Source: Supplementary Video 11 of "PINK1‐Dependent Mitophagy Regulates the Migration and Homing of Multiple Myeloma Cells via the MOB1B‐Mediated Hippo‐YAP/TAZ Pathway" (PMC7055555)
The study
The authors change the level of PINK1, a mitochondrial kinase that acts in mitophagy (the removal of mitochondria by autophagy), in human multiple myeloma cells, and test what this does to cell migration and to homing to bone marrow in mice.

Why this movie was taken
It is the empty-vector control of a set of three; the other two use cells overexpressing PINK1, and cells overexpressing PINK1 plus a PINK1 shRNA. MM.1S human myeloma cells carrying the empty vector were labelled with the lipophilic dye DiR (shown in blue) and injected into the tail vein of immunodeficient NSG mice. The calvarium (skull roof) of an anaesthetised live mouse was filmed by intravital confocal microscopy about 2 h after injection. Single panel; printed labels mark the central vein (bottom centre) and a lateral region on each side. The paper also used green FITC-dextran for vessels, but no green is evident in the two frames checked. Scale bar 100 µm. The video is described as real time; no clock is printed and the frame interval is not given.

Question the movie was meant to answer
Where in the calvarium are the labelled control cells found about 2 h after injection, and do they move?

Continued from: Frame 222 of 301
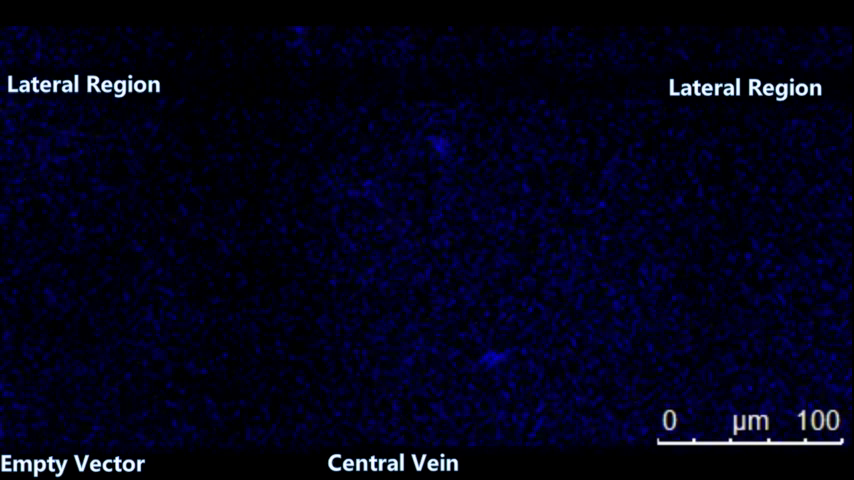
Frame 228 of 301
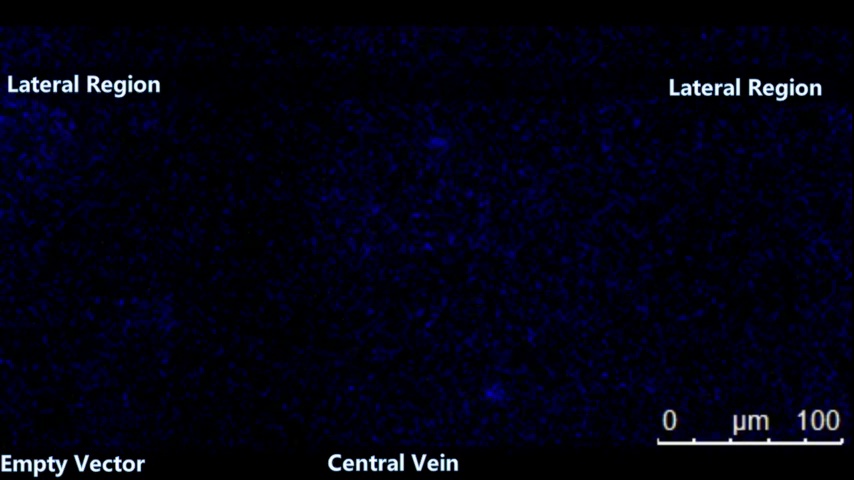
One myeloma cell is probably moving slowly along the central vein region while another source stays held, the clearest contrast so far between a mobile and a stationary signal. The DiR body nearer the vein label shifts about 19 µm further toward that end, most of it in the first few images and only about 3 µm in the last step. It passes through a faint, streak-like intermediate position and rounds from about 15 by 9 µm to roughly 10 µm across. At ordinary playback this averages about 0.1 mm/s, too fast for crawling and far slower than the cells smeared by flow, so rolling on endothelium and then slowing would fit. In other work, MM.1S cells roll on selectins under flow (PMC10798956). Successive cells or a changing optical section could mimic one path.

The held source keeps its place to within a few micrometres, so sideways drift of the whole field cannot explain the shift. It vanishes as central background peaks, returns brighter and rounder as that background falls, then fades again, the fifth such round. That fits an arrested cell or a fixed autofluorescent spot carried through focus by breathing. The loose lateral patch also returns.

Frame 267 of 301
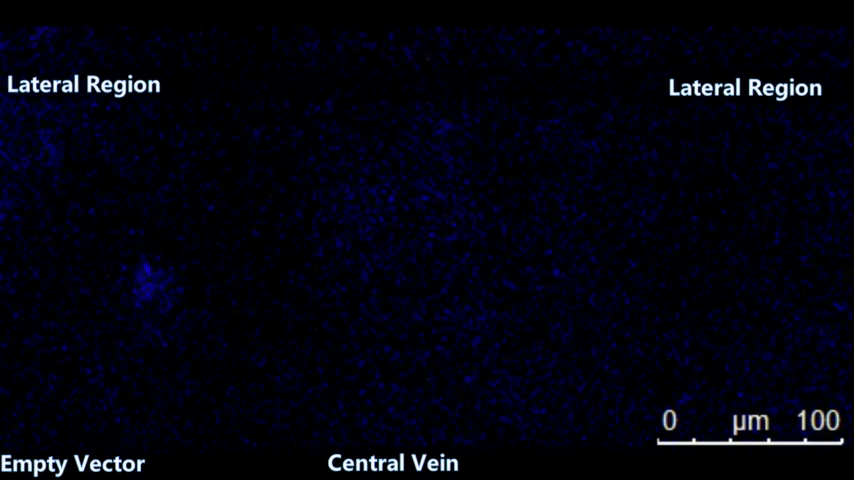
Blood is probably carrying labelled myeloma cells through both the central vein and the lateral region with the loose patch. The slowly moving body near the vein label first stays within about 2 µm for two more images while it dims, then is lost. That would fit a cell that stopped and left focus, so a rolling cell that briefly held on remains possible. The held source farther along is also lost as the background settles. In the vein band, short streaks pass, two of them together. An intense, rounded body about 13 µm across and, one image later, a 14 µm streak each appear once. The rounded body lies about 17 µm from the last position of the slow one, but many images later, so nothing links them.

On the patch's side, a body about 14 by 16 µm appears, and in the next image one about 17 by 12 µm lies some 28 µm away, farther from the vein label. It then loosens almost in place to a cluster about 23 by 28 µm. These could be one cell or clump moving with blood, or two arrivals. The cluster is too broad for one sharply focused MM.1S cell. Within the patch, a small spot holds its place throughout, as a trapped cell or autofluorescence would. No cell visibly crawls.

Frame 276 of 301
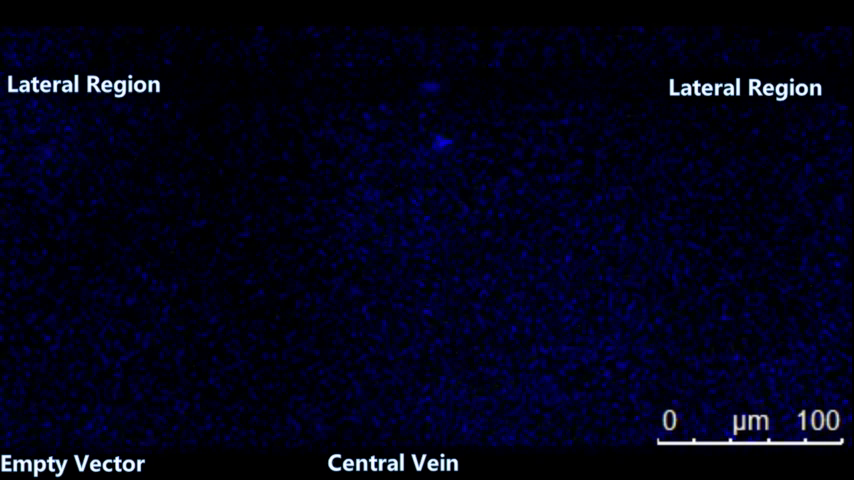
A myeloma cell, or a small clump, is probably being carried through the loose patch's lateral region, the most coherent travel so far. The loose DiR cluster moves about 17 µm toward the end with the vein label, condensing to roughly 15 by 24 µm, then about 30 µm farther the same way as a brighter body of about 12 by 20 µm. At ordinary playback this is 0.2–0.4 mm/s, close to blood speed measured in other calvarial sinusoids (0.1–0.3 mm/s, PMC7156750), so sinusoidal flow alone could explain it without rolling; crawling would be far slower. The earlier body on this side had shifted the other way, so more than one cell may be involved. The route matches that of the bright body seen here much earlier, which suggests a shared vessel. The body is then lost, and a faint haze near its earlier position is probably the weak spot that recurs there.

In the vein region, a DiR body about 16 by 6 µm appears and vanishes. The held source brightens again to about 10 by 8 µm at its usual place, beside a new thin signal some 30 µm away, as background rises centrally and the lateral signals fade. That rhythm has accompanied each of its returns. No cell visibly crawls.

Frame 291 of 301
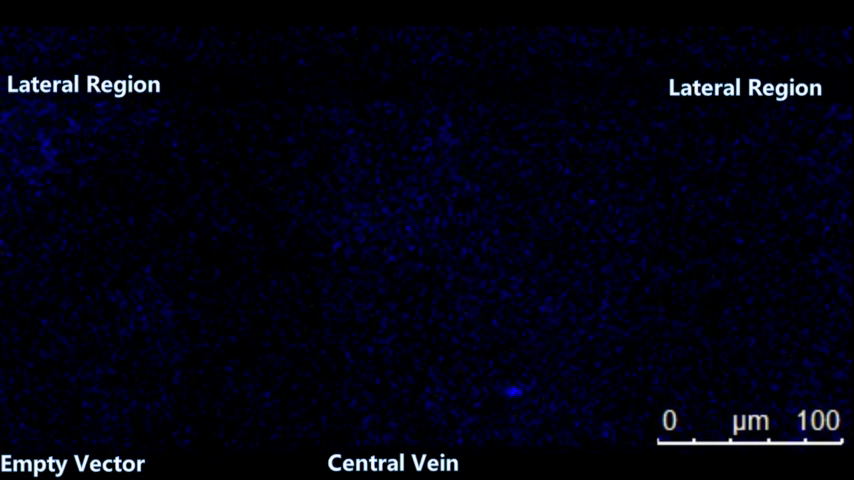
A myeloma cell may be held in the central vein region, while another signal has just come into view nearer the vein label. The held source is lost as central background rises, returns as a compact spot when it falls, then fades, reappears as a weak elongated signal and is now haze. Its centre stays within about 5 µm throughout, and this is the sixth time it has followed the same rise and fall, roughly once every 50 frames. So persistent a source cannot be a cell passing in blood; an arrested cell or a fixed autofluorescent spot, carried through focus by breathing, fits. Its changing outline need not mean that a cell is reshaping itself.

The thin signal beside it is gone, so it may have been a passing cell. A new DiR body, about 9 by 5 µm, appears in one step some 140 µm away while the haze remains, so the held source has not moved there. It could be a cell brought by blood and cut near its edge.

The loose lateral patch and the small spot between it and the vein return, again suggesting fixed sources. No cell visibly crawls.

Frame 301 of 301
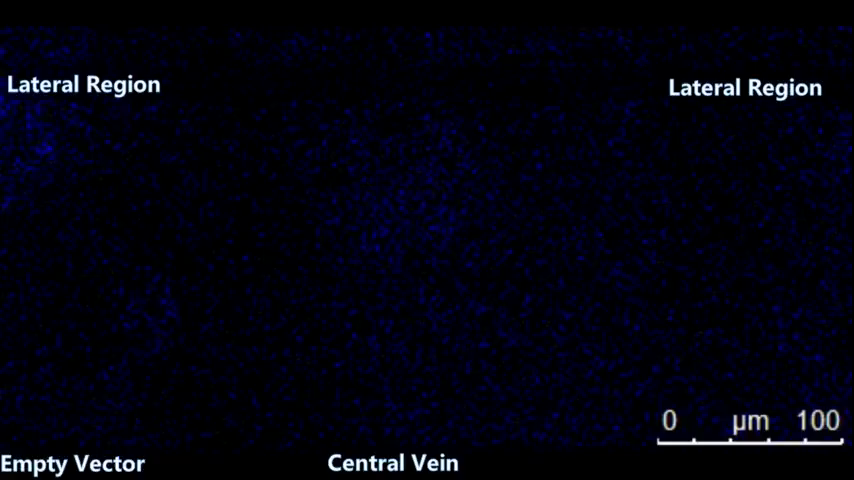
Blood is probably still carrying the odd labelled myeloma cell through the central vein as the movie ends, leaving none clearly lodged. A DiR streak about 20 µm long and 4 µm thick appears for one view at the far end of the vein region, fitting another cell smeared by flow.

The body nearer the vein label shrinks to a point within about 3 µm of its former centre, then is lost. Its remnant weakens my suggestion of a cell simply carried past: something briefly held and leaving focus also fits. The held source farther along falls to weak haze and is now indistinguishable from background, as it has been between earlier rounds, so its arrest stays unproven. The loose lateral patch persists, as does weak signal between it and the vein, again favouring fixed sources.

Overall, these control cells appear mostly as brief passages through the central vein, with occasional larger bodies carried through one lateral region, one possible slow cell, one recurring held source and no visible crawling. No strong passing signal was seen in the opposite lateral region. Without dextran, vessel walls cannot be drawn, and this movie alone cannot show PINK1's effect.

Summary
MM.1S myeloma cells injected into a tail vein reach the skull marrow in blood. In other work, homing cells slow on endothelium through selectins, CXCL12–CXCR4 and integrins, arrest, then crawl out. This film, about 2 h after injection, probably shows mostly the delivery step; with no clock, I give frame numbers. About forty brief DiR signals, many about 14 µm long and 5 µm thick and some up to 47 µm, cross a faint band about 150 µm wide that probably marks the central vein (frames 23–295), usually for one image. Larger bodies pass through one lateral region (frames 92–96 and 263–271). One central body moves slowly and then stays (frames 219–232). Another central source recurs at one place, within a few micrometres, in six rounds (near frames 20, 73, 122, 171, 223 and 279). The background rises each time, about every 50 frames, probably as breathing moves the tissue through focus. This favours a fixed source over repeated passing cells. No crawling or vessel exit is visible.

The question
The movie answers this partly. Probable control cells appear mainly in the central vein and, less often, in one lateral region; no strong passing signal is seen in the opposite one. They move: streaks and one-image appearances fit transport by blood. In the lateral region, bodies advance 17–40 µm between images toward the end with the vein label. At an ordinary 25–30 frames per second this is about 0.2–0.6 mm/s, near or somewhat above blood speed in calvarial sinusoids (0.1–0.3 mm/s, PMC7156750) and far above crawling. The recurring central source is the best candidate for a held cell, but its identity is unproven. At frame 301 no cell is clearly lodged. Without visible dextran, a clock or steady focus, the movie cannot trace vessel walls, fix speeds or show PINK1's effect.

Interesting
First, one central site regains DiR signal with each background rise, best seen just before and after the peak. It could be an arrested cell or an autofluorescent spot swept through the focal plane by breathing. I am confident the site is fixed, unsure it is a cell. Imaging gated to respiration, Z-stacks with vessel dye and uninjected mice would tell.

Second, vein cells look thin and drawn out along the scan lines, while lateral bodies are often longer along their direction of travel and can be followed for two or three images. Faster flow in the vein and slower flow in sinusoids would explain this, with moderate confidence, because scan direction and focus also alter shape. Fast scanning with dextran could measure speeds; blocking selectins or VLA-4 should affect the slow central body (frames 219–232) if contact slows it.

Third, some lateral bodies exceed single-cell size (17 by 25 µm at frame 96; 23 by 28 µm at 267), and both passages share a route. Small clumps could follow one sinusoid and lodge differently from single cells. Confidence is low, since blur or smear could enlarge one cell. Mixing two dye-labelled populations and adding a nuclear marker would test this.

